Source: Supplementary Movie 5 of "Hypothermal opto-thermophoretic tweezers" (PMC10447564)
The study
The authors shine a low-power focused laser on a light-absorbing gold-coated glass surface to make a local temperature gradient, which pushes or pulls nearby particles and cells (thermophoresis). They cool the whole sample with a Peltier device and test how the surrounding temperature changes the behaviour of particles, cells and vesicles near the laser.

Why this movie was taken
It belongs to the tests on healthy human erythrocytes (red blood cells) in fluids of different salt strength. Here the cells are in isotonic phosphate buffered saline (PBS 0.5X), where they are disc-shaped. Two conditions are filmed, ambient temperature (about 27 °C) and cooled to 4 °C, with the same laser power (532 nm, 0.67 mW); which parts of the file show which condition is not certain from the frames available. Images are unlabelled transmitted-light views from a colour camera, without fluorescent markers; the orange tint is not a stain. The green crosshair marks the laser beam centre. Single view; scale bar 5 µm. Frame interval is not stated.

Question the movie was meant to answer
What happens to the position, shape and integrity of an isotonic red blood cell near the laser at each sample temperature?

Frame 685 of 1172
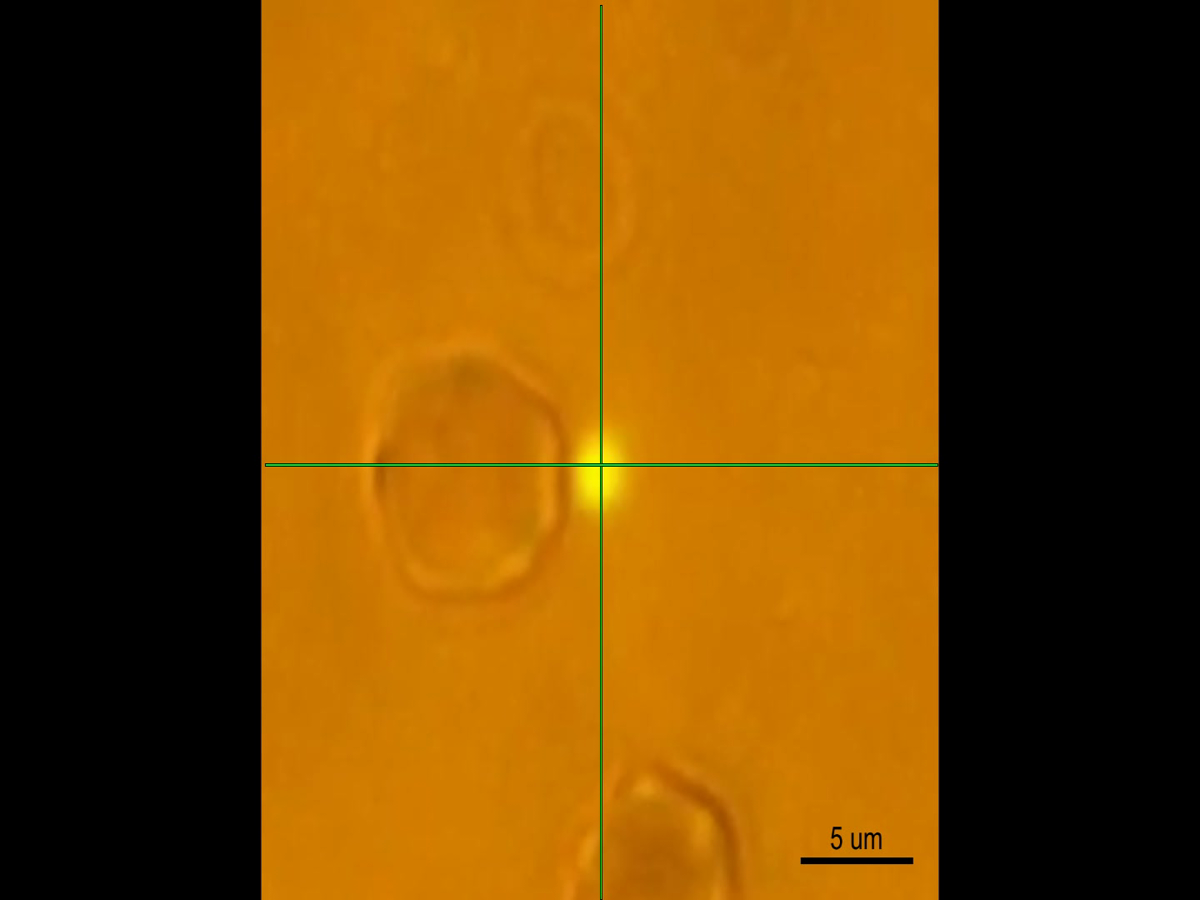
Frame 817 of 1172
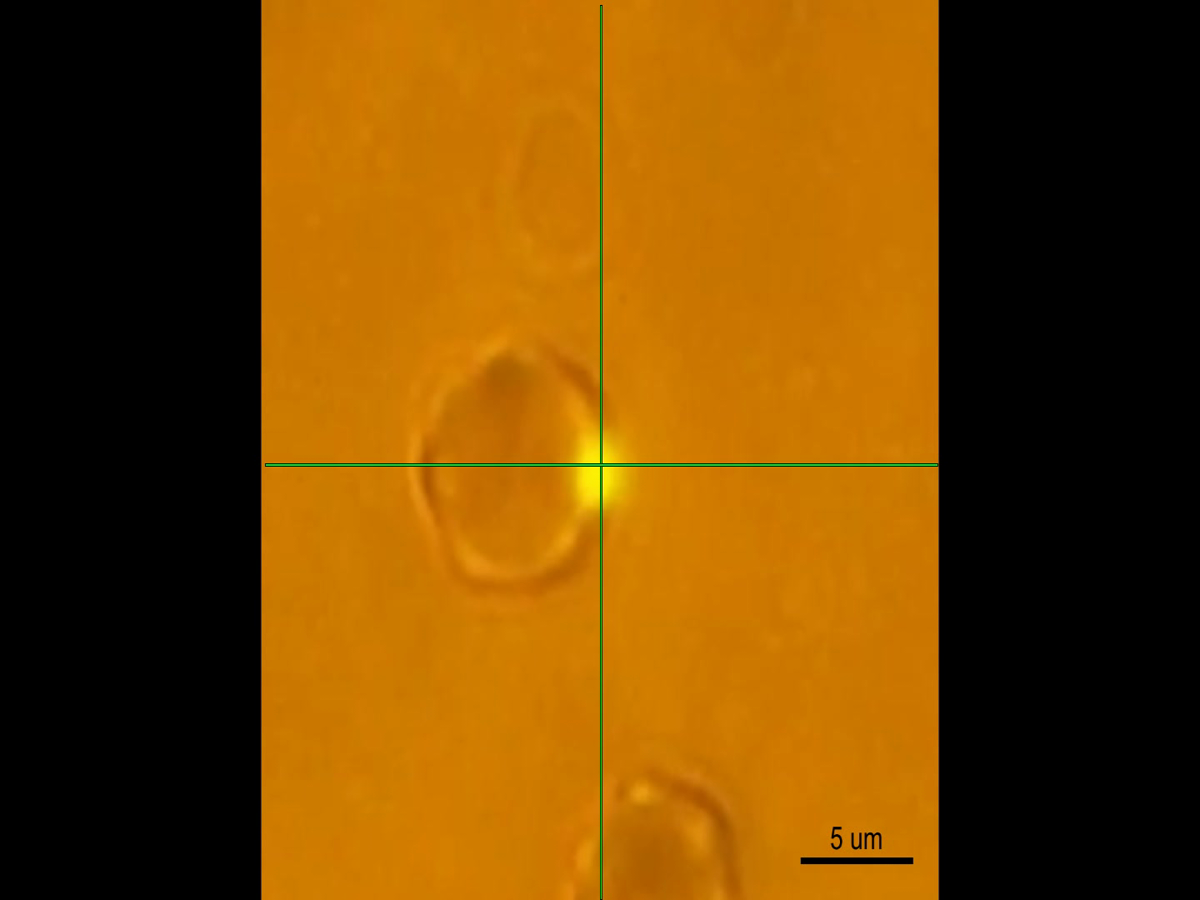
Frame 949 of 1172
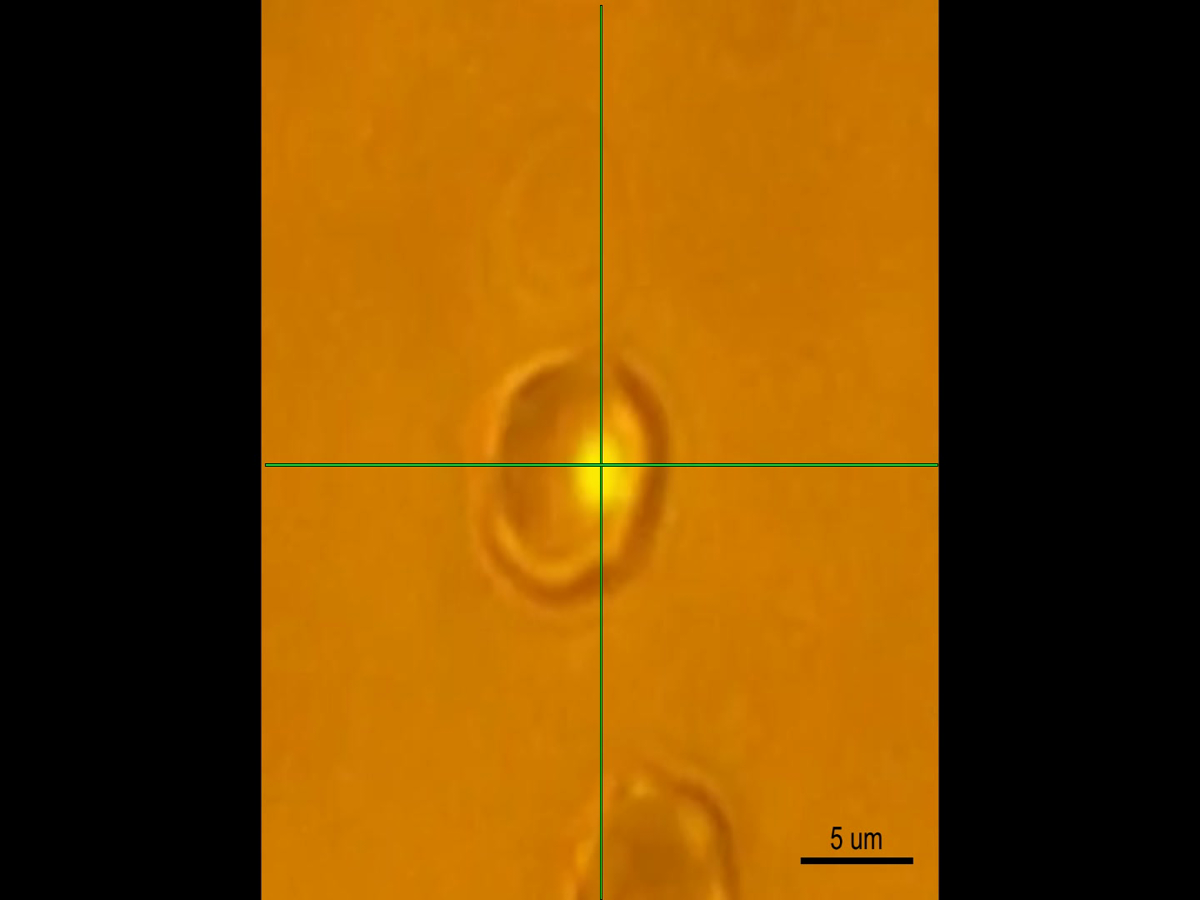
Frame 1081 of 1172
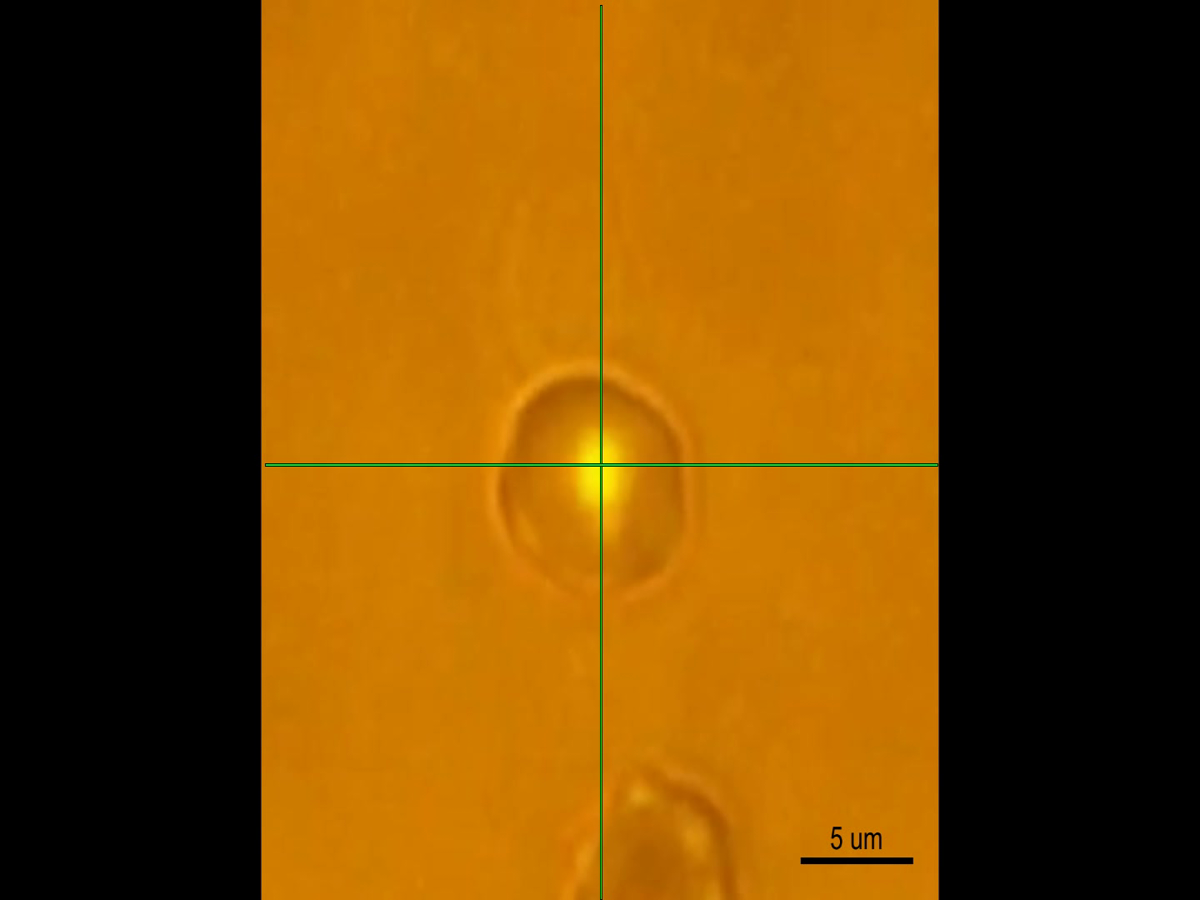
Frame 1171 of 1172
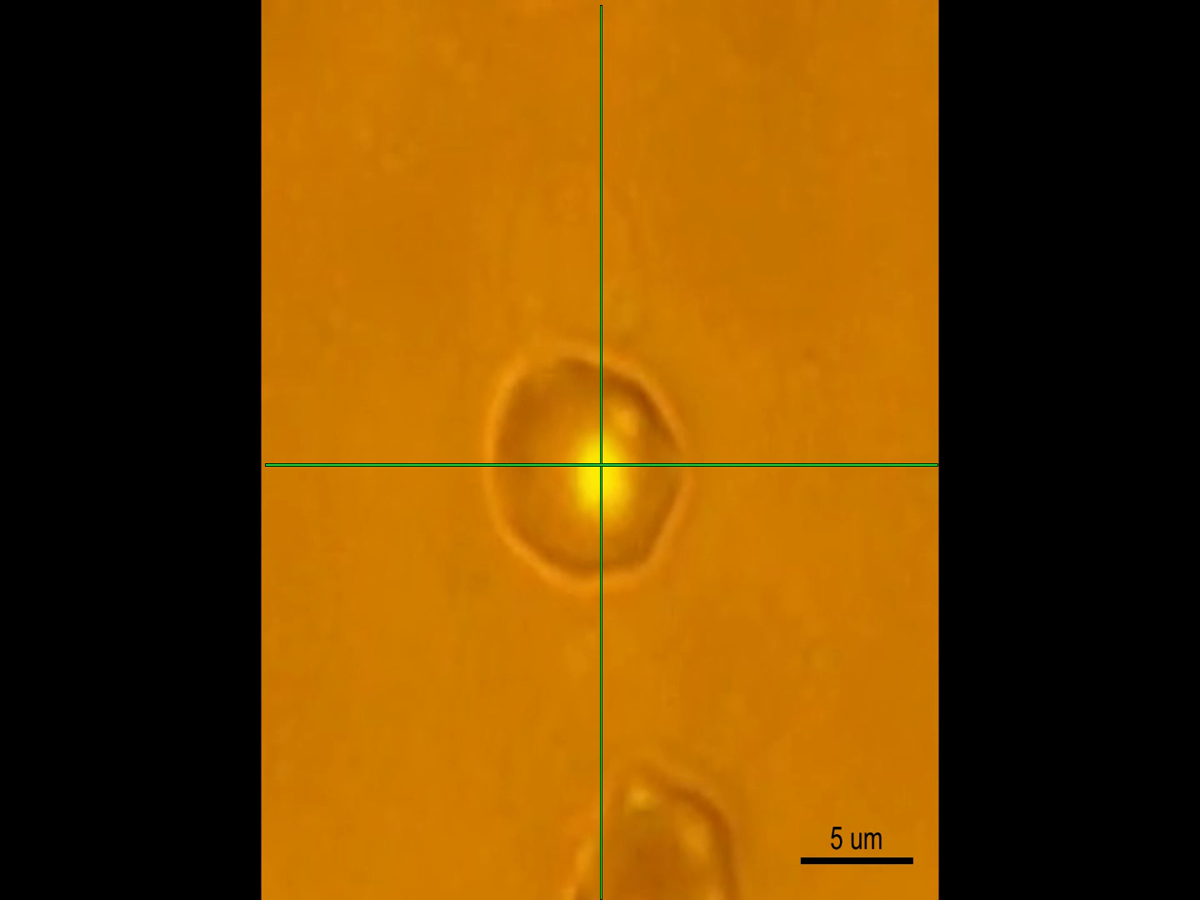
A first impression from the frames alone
The trapped cold cell reverses its rim contrast while the neighbour does not, suggesting it moves axially or turns its bowl inside out. Seen: up to about 961 the rim is a thick dark band with a bright inner band. From about 1051 it is a bright outer line around a darker interior, the look of the 27 °C cell at its start. The neighbour keeps its own rim pattern, so a whole-field focus change is unlikely. Inference: the cell itself changes height above the gold, or a cup-shaped cell inverts, as it reaches the hottest point. Axial movement would matter because height above the absorber sets the temperature the membrane feels, and so may help it survive. The notes treat the brief paling here but not this lasting polarity switch.

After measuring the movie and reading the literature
One chilled red cell's rim contrast switches
In one chilled red blood cell, the half of the outline nearest the laser turned from mostly dark-edged to bright-edged as the cell centred on the hot spot, perhaps because a tilted cell levelled out, although its height was never measured.

What cannot be settled comes first. No height, phase or through-focus data exist in these files, so whether the cell tilted, rose, sank or changed shape is untested. The event was counted in one isotonic cold cell, and neither of two other 4 C red-cell clips clearly repeats it: the hypotonic cell shows no clear reversal and the crenated cell only a faint outer halo.

The contrast change itself is real. A cell edge in plain transmitted light flips between bright-outside and dark-outside as it passes through focus (established optics). In early frames the far side was bright-outside and the beam side mostly dark-outside (+1.20 against -0.72, stable to jittered outlines). By 1031-1047 both sides were bright-outside (+3.20 and +2.83), and the bright-outside fraction rose from 0.56 to 0.96. The change coincides with the cell centre reaching the beam.

The first reader's account needs correcting: the rim was never wholly dark, so about half reversed. Some measures weaken the case. Just before the switch the beam-side value depends on outline placement (-1.52 to +0.64), it was near zero at 891-915, and the lower rim briefly relapsed. The neighbour's gradient drifted slightly, though its dark arc never reversed (-37 to -34) and its image correlation stayed at 0.974-0.989. There is one such neighbour, cut by the frame edge.

Opposite polarity on opposite sides is what a tilted disc straddling focus should give; PMC9222013 states the same optical expectation. Levelling is therefore my preferred reading, about 65%. Whole-bowl inversion is less likely because the far half kept its polarity, but local smoothing of a wavy cell is not excluded. Haemoglobin loss is unlikely, because edge contrast strengthened.

The single 27 C cell started bright-outside; its beam side turned dark-outside at about 277-289, just before it faded. Lysis confounds that comparison.

The source shows much of this without describing it. Fig. 3c prints both rim looks, Fig. 1 draws a force component perpendicular to the surface, and Supplementary Fig. 5c shows that bright outline with darker interior is the common look of isotonic cells. So the final state is ordinary. Tilted trapped red cells are modelled in optical traps (PMC10368044), and heated spots can roll particles (PMC7615027). What remains is the half-by-half time course in one cell. The proposed role of height in survival is unsupported; cooling already explains it.

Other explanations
1. Real shape change (bowl inversion, rim thickening or smoothing of a wavy cell), alone: about 25%. For: wavy outline before, pale thin-rimmed stage at 987-1005, deformation at 1035-1081. Against whole-bowl inversion: the far half kept its polarity. Local shape change is not excluded and may coexist with tilt.
2. Whole-field refocus: about 4%. For: the neighbour's gradient and inner bright band drift slightly. Against: its arc never reverses; correlation 0.974-0.989.
3. Laser glow altering rim contrast: about 3%. The reversal includes rim away from the masked spot.
4. Haemoglobin loss or index change: about 2%. Rim gradient rose to about 3 while the lysing 27 C cell fell to -0.4.
5. Splice or compression: about 1%.

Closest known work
Nearest opened: PMC10447564 (source). Same: Fig. 3c pictures both rim looks, Fig. 1 gives axial force and bead defocus. Left as new: only the time course in one cell, half by half, and its coincidence with centring.
PMC9222013 (opened, passages): a slanted red cell should differ in focus between opposite sides of its outline. Same optical argument; differs: free sedimented cells, and there it was used to reject slant.
PMC10368044 (opened, passages): modelled red cells take flat, folded or tilted orientations in multi-beam optical traps. Differs: optical forces, no heated surface.
PMC7615027 (opened, passages): out-of-plane roll of an inorganic particle near heated spots, from convection. Differs: not a cell.
PMC5386207 and PMC9882605 (search result only; the latter is the preprint).

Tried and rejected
Threshold masks merged with the laser halo. An outermost-lobe sign measure did not follow the switch clearly (about 0.46 to 0.5-0.8, with a dip to 0.20 at 987), because of faint halos; reported as weak. Movies 2 and 6 could not fix which polarity means up. Movie 7's halo gain is weak: the comparison cell's halo also changed, in the opposite direction (8.8 to 6.4), and the target was hand-tracked. The neighbour's fixed-ellipse gradient was unreliable at the frame edge, so its arc was measured directly. Searches 24-26, 31, 32, 36-38 returned no report of this reversal; that covers only open titles and abstracts.

